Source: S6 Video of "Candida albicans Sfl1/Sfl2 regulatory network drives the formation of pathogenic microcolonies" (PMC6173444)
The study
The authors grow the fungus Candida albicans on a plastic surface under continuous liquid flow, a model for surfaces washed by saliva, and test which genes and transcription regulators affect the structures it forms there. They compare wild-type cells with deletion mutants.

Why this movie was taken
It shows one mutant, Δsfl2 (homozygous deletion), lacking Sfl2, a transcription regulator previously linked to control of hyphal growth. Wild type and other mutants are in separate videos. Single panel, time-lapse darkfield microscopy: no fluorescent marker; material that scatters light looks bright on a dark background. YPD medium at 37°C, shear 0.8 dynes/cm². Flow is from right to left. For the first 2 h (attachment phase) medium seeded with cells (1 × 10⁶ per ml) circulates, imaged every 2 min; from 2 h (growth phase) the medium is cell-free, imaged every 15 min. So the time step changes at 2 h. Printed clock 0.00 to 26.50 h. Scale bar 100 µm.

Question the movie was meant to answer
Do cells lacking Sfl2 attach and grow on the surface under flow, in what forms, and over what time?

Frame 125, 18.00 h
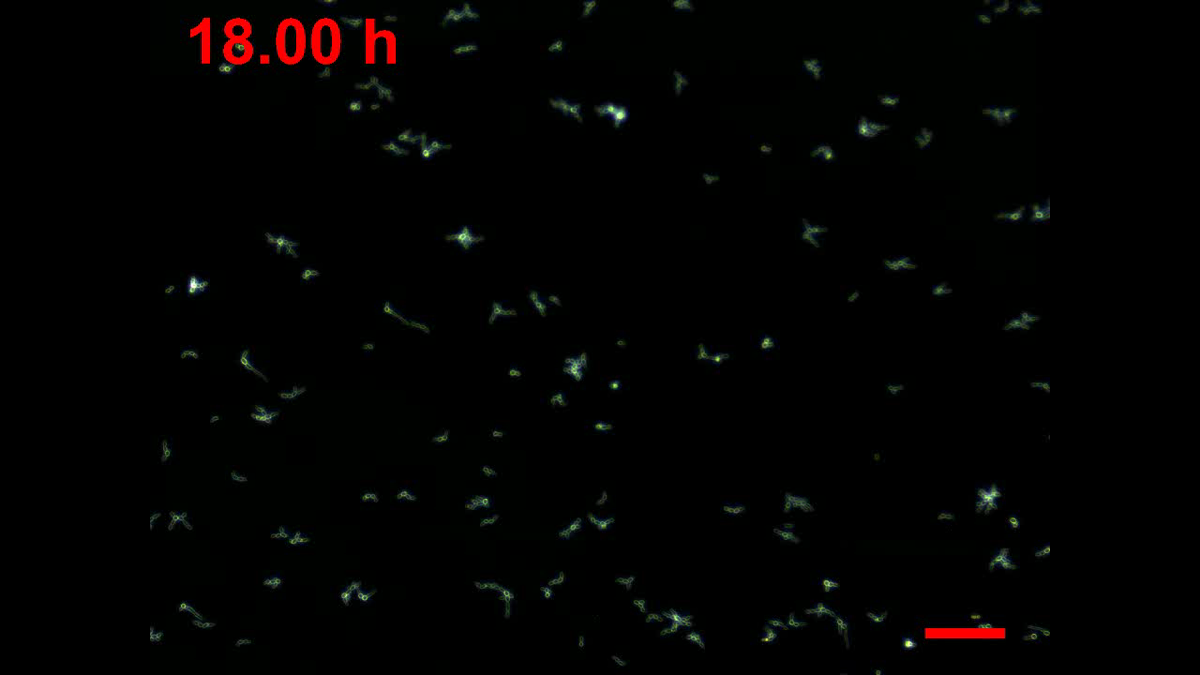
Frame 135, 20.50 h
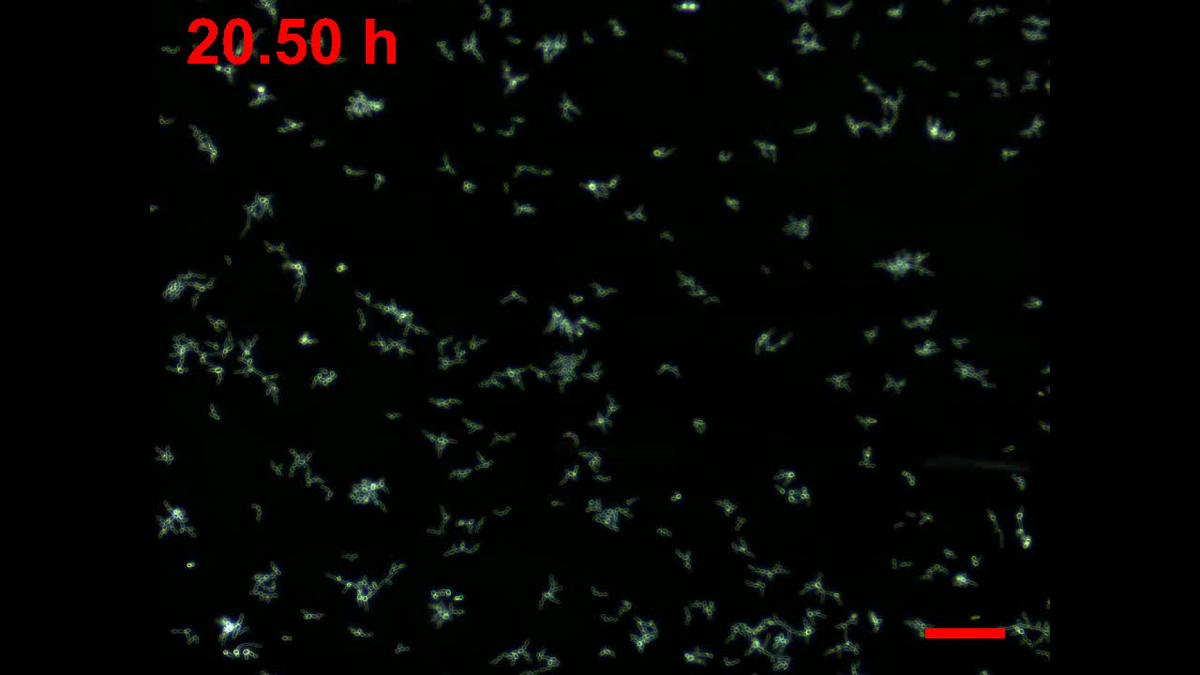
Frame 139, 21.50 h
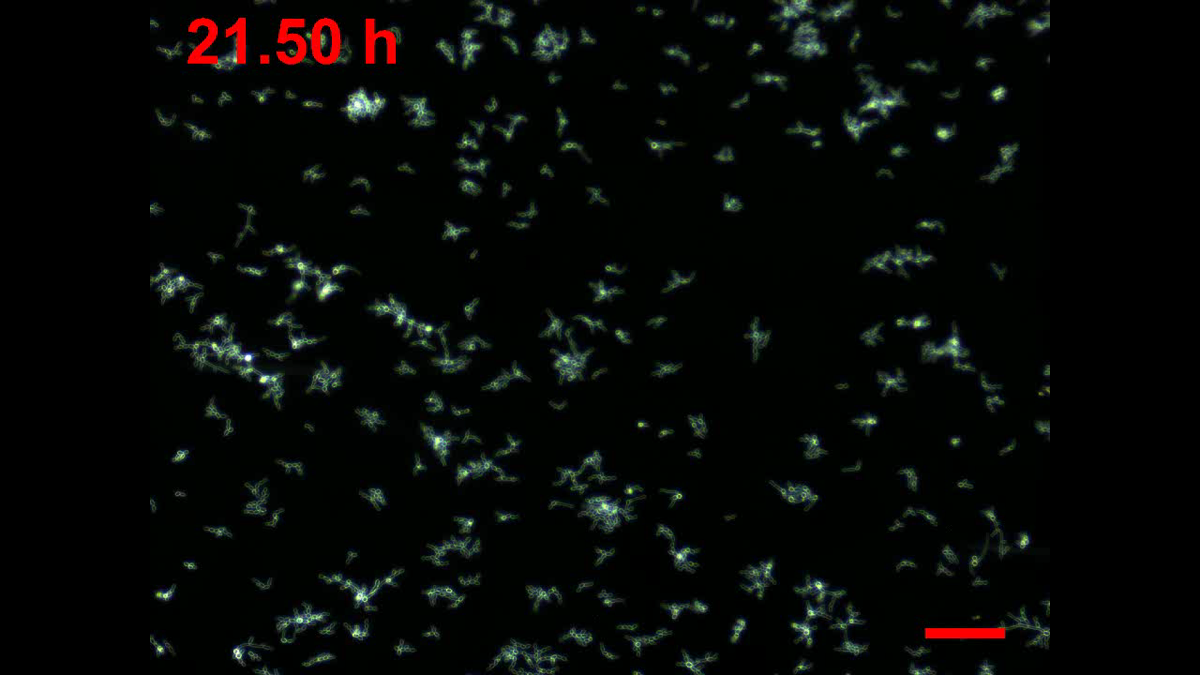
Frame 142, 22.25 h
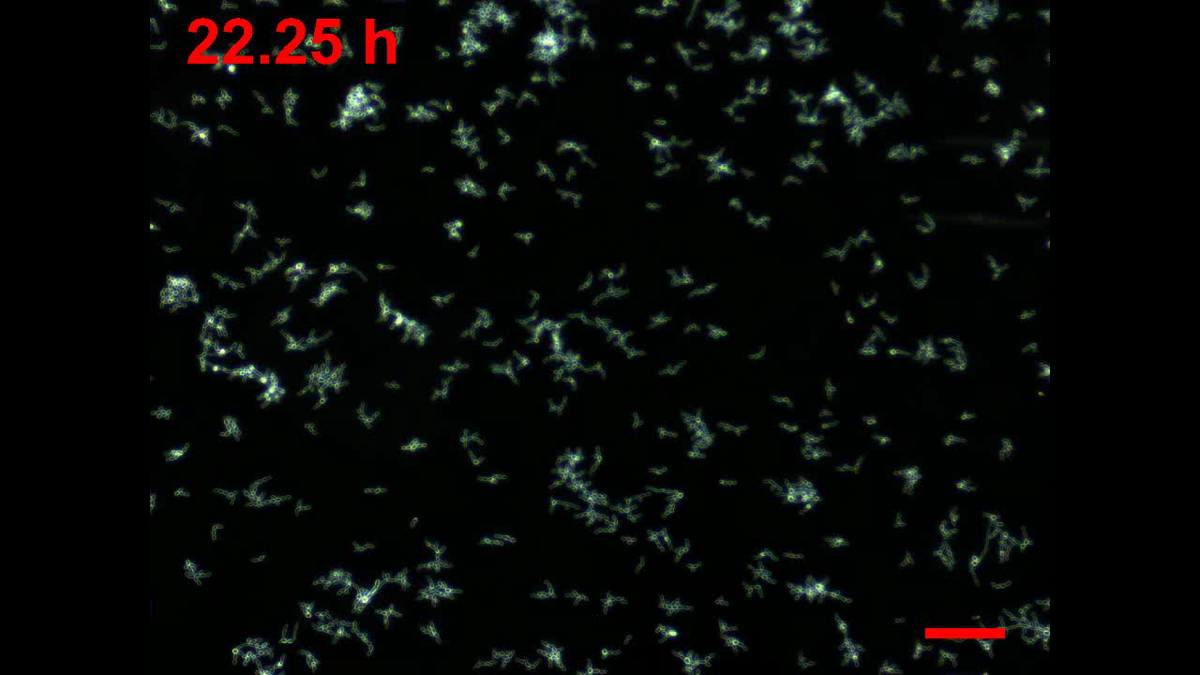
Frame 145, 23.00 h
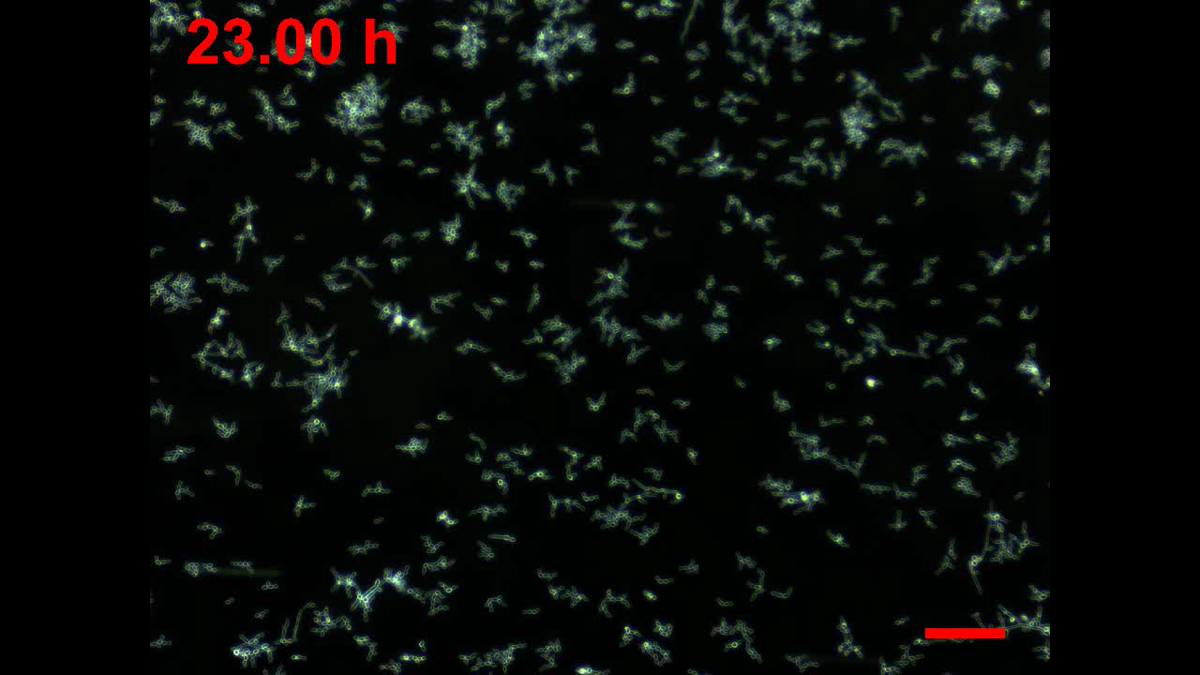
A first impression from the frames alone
A Δsfl2 filament elongates first, then becomes lined with rounded cells within about two hours. A round mother cell extends a long tube from 17.25 h, which lengthens until about 19.25 h. Rounded cells then collect along its sides and end, making a branched chain by 20.50 h. The later top-edge and curved filaments also gain rounded side cells. In wild-type biofilms, hyphae can bud lateral yeast that act as dispersal cells. Early lateral budding in Δsfl2 would link failure to maintain hyphae with constant shedding and reseeding, because each filament would become a source of weakly held cells. Captured cells sticking to the filament could give the same picture.

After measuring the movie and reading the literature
Fungal filament sprouts side buds, as wild type does
A filament of the Candida mutant lacking Sfl2 grows for about two hours and then sprouts side cells from its own wall, but two of three wild-type filaments followed in the companion movie did so at a similar age, and an earlier paper on the same flow system describes side budding.

The test that would settle whether the mutant buds earlier than wild type, many matched filaments, could not be made: automatic picking gave 0 of 8 usable wild-type filaments and 1 of 4 in the mutant. What follows rests on three hand-picked filaments per strain, one chamber each.

A germinated Δsfl2 cell lands at the downstream edge between 16.75 and 17.00 h and extends one tube. From mother centre to tip it measures 14 µm at 17.00 h and 57 µm at 19.25 h, about 19 µm per hour, then slows to about 10 and reaches 72 µm at 20.75 h. Side cells appear near the base at 18.50-18.75 h, at mid-tube by 19.00 h and near the tip from 19.50 h; by 20.50 h it is a branched chain. The observation is real, with two corrections: the tube does not stop when side cells appear, and many side cells are elongated.

Do the side cells bud or stick? Both occur. On this filament the mid-tube cell starts as a swelling and its area rises smoothly, 2, 7, 13, 16, 26, 37, 48 pixels per 15-minute frame. On a neighbour a clump arrives in a single frame, 0 to 63 pixels, and the whole filament is lost by 20.00 h. On a third, foreign cells lie on the tube before its own branch appears. Three of three grow a side cell of their own; two of three also catch cells.

Is this caused by losing Sfl2? Not shown. Two of three wild-type filaments have a first side cell at about 1.8 and 2.2-2.7 h, against about 1.75 to 2.75 h in the three mutant filaments. Against this reading, the third wild-type filament stays bare until about 3.1 h, the mutant's base-side cell at 1.5-1.75 h is the earliest of all, and one Δsfl1 filament branches much later. A modest shift in timing therefore remains possible. The sites as septa, the yeast identity of the buds and the cause are untested.

The link to shedding and reseeding is also untested: no bud was followed to a new site.

The paper reports lateral budding yeast and pseudohyphae, with dispersal and regrowth, for wild type and shows side cells in Fig 1. For Δsfl2 it reports weaker filamentation, small microcolonies and lower HWP1 and HYR1 under flow. The group's earlier flow-cell paper, PMC5715965, describes profusely budded hyphae, detachment of buds and continuous seeding. All that is left as new is one timed example in Δsfl2. The finding is genuine but ordinary.

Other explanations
(1) All side cells captured: came out against for A's mid-tube cell (gradual growth at one point); for it, capture is seen on B and C, 2 of 3 filaments. As main cause for A, about 5%.
(2) Δsfl2-specific early lateral budding from failed hyphal maintenance: for it, WT1 is the latest of six and Δsfl1's filament is later still; Fig 6 shows HWP1 and HYR1 down in Δsfl2 under flow; the paper reports less robust filamentation. Against it, 2 of 3 wild-type filaments fall in or near the Δsfl2 age range and A keeps elongating for at least 1.5 h after budding starts. A shift in degree is not excluded, about 14%.
(3) Focus, drift or display artefact: drift ≤0.4 px and the structures persist over many frames. About 1%.
(4) Side buds as the source of shedding and reseeding: untested; 0 buds were followed from a filament to a new site, and B was lost whole.

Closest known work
PMC5715965 (opened), nearest: same group and flow system; wild-type hyphae at 37 °C are "profusely budded" at 8 h, yeast budding off hyphae detach, continuous detachment and seeding. Same phenomenon and same proposed consequence. What is left as new: only that a Δsfl2 filament also does this, and its timing in one example.
PMC6173444 (source, opened): lateral budding in wild type under flow; no Δsfl2 timing.
PMC2847914 (opened by passage): filaments constitutively make lateral yeast on subapical segments, with PES1 raising them and a link to dispersal; no SFL2 in passages read.
PMC8139900 (opened by passage): lateral yeast emerge as subapical compartments leave G1; after ACE2 loss they come early while hyphae continue. Same form as filament A, different gene.
PMC3744398 (opened by passage): Sfl2 promotes filaments partly through UME6, TEC1 and BRG1; no bud timing in passages read.
PMC12931275 (opened by passage): Sfl1/Sfl2 phosphorylation control; no lateral budding in passages read.
PMC6106089 (not opened, abstract): dispersed cells are yeast from top hyphal layers.

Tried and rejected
Automatic sampling of isolated filaments: no picks at 2.50 h in Δsfl2; of 4 picks at 17.75 h, 1 readable filament (tube by 16.25 h, side cells by 19.25 h, but a clump sat on it at 18.75 h, and it was lost by 19.75 h); 0 of 8 wild-type picks usable. So no rate comparison. 
Geodesic thresholded length broke at dim gaps and was non-monotonic; replaced by tip search along a fixed path, whose B value at 18.00 h (45 µm) is an outlier from an adjacent cell. 
Filament B as the reader's filament: rejected, gone by 20.00 h. Capture as sole cause: rejected for A only. Top-edge filament as a second example: too crowded. 
Δsfl1 comparison: tube at 1.33 h, near-base side branch at about 5.0-5.25 h, mid-tube nubs at about 6.0-6.5 h, in one filament. This favours some link between the Sfl1/Sfl2 balance and side-cell timing, but it is one filament of another mutant.

